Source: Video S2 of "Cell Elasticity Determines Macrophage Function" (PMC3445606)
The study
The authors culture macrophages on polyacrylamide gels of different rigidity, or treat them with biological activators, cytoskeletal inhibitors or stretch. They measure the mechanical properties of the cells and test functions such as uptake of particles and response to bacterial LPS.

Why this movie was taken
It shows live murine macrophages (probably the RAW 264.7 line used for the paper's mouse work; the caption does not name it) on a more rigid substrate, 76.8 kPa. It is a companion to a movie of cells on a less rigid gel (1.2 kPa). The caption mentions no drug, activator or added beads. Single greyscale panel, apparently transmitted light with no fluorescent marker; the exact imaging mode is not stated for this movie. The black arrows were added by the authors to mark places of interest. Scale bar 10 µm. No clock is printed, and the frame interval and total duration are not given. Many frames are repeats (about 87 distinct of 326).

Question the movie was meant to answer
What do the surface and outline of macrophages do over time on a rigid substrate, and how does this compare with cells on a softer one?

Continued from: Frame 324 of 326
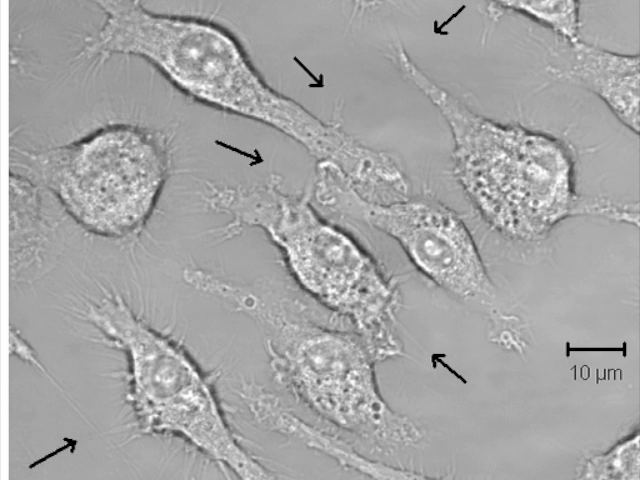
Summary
These macrophages stay spread on the stiff gel while rebuilding their edges, probably by Arp2/3-driven actin protrusion alternating with cortical pull-back between adhesions. No time scale is given, so I use frame numbers. Most activity is at process tips. In the lower central cell, one long process gathers ruffles into a hooked flap (39–61), resorbs it by 84 and re-extends by 106. Its opposite end condenses into a rosette at 181, spreads into a veil (196–219), then draws in by 256. From about 256 to 290 its body flattens: the dark outline of its flank fades and a thin, ruffling skirt spreads around it.

Ruffling also yields vesicles. Pockets at the hook's base (61–73), in the rosette (170–219) and in a left-edge cell's fold (129–159) become round vesicles that move inward, the clearest being the left-edge pair, which appears to fuse at 181. Sealing is not resolved, and forces and molecules are inferred, since nothing is labelled.

The small oval cell changes lastingly: smooth at its upper end at frame 1, it ruffles there by 39, spreads a thin veil from about 76 and keeps a tapered process to the end. Nuclei shift by about 3 µm or less, but a process entering from the bottom edge advances about 18 µm from 1 to 324.

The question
The movie answers the question partly. On the 76.8 kPa gel, macrophages remain well spread, mostly elongated or polarised, with fringes of fine spikes and with ruffles that form and collapse throughout. Outlines change mainly at process ends, by a few micrometres in either direction, while bodies stay nearly in place. The small oval cell's new process, the lower central cell's flattening and the advancing bottom-edge process are larger changes. The rounded cell ends more compact, still fringed by spikes.

The comparison is only qualitative. In the companion 1.2 kPa movie most cells are rounded, roughly 14 µm across in the middle of the field, with short spikes and small ruffles around the rim rather than long processes. Those cells are also active, so the visible difference is in spreading and in where protrusions form; with one field each and no clock, the rates cannot be compared.

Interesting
1. Macropinocytosis is visible without dye. In the left-edge cell two pockets outlive their fold (129–159), sit side by side at about 1 µm each, and become one 1.3–1.4 µm vesicle at 181. In other macrophages, including RAW 264.7, colliding ruffles commonly make macropinosomes and one ruffle can make several (PMC8355319). My confidence is good for uptake, moderate for fusion. Fluorescent dextran would confirm both, and a PI3-kinase inhibitor should leave ruffles but block sealing.

2. The vesicle born at the hook's base runs about 6 µm inward (73–106), parks (106–204), then moves another 5 µm (204–238), at times while the tip extends outward. This suggests motor transport with pauses, with moderate confidence. Nocodazole or dynein inhibition would test it.

3. The lower central cell flattens (256–290) as the bottom-edge process spreads its tip a few micrometres from that flank. The process advances by roughly 3–6 µm between frames 1, 84, 181, 256 and 324, with a stall around 61–106, while neighbouring tips oscillate. Whether its approach prompts the flattening is unknown; my confidence is low. Many such encounters could be scored against random timing, or a cell-sized probe brought near the flank.

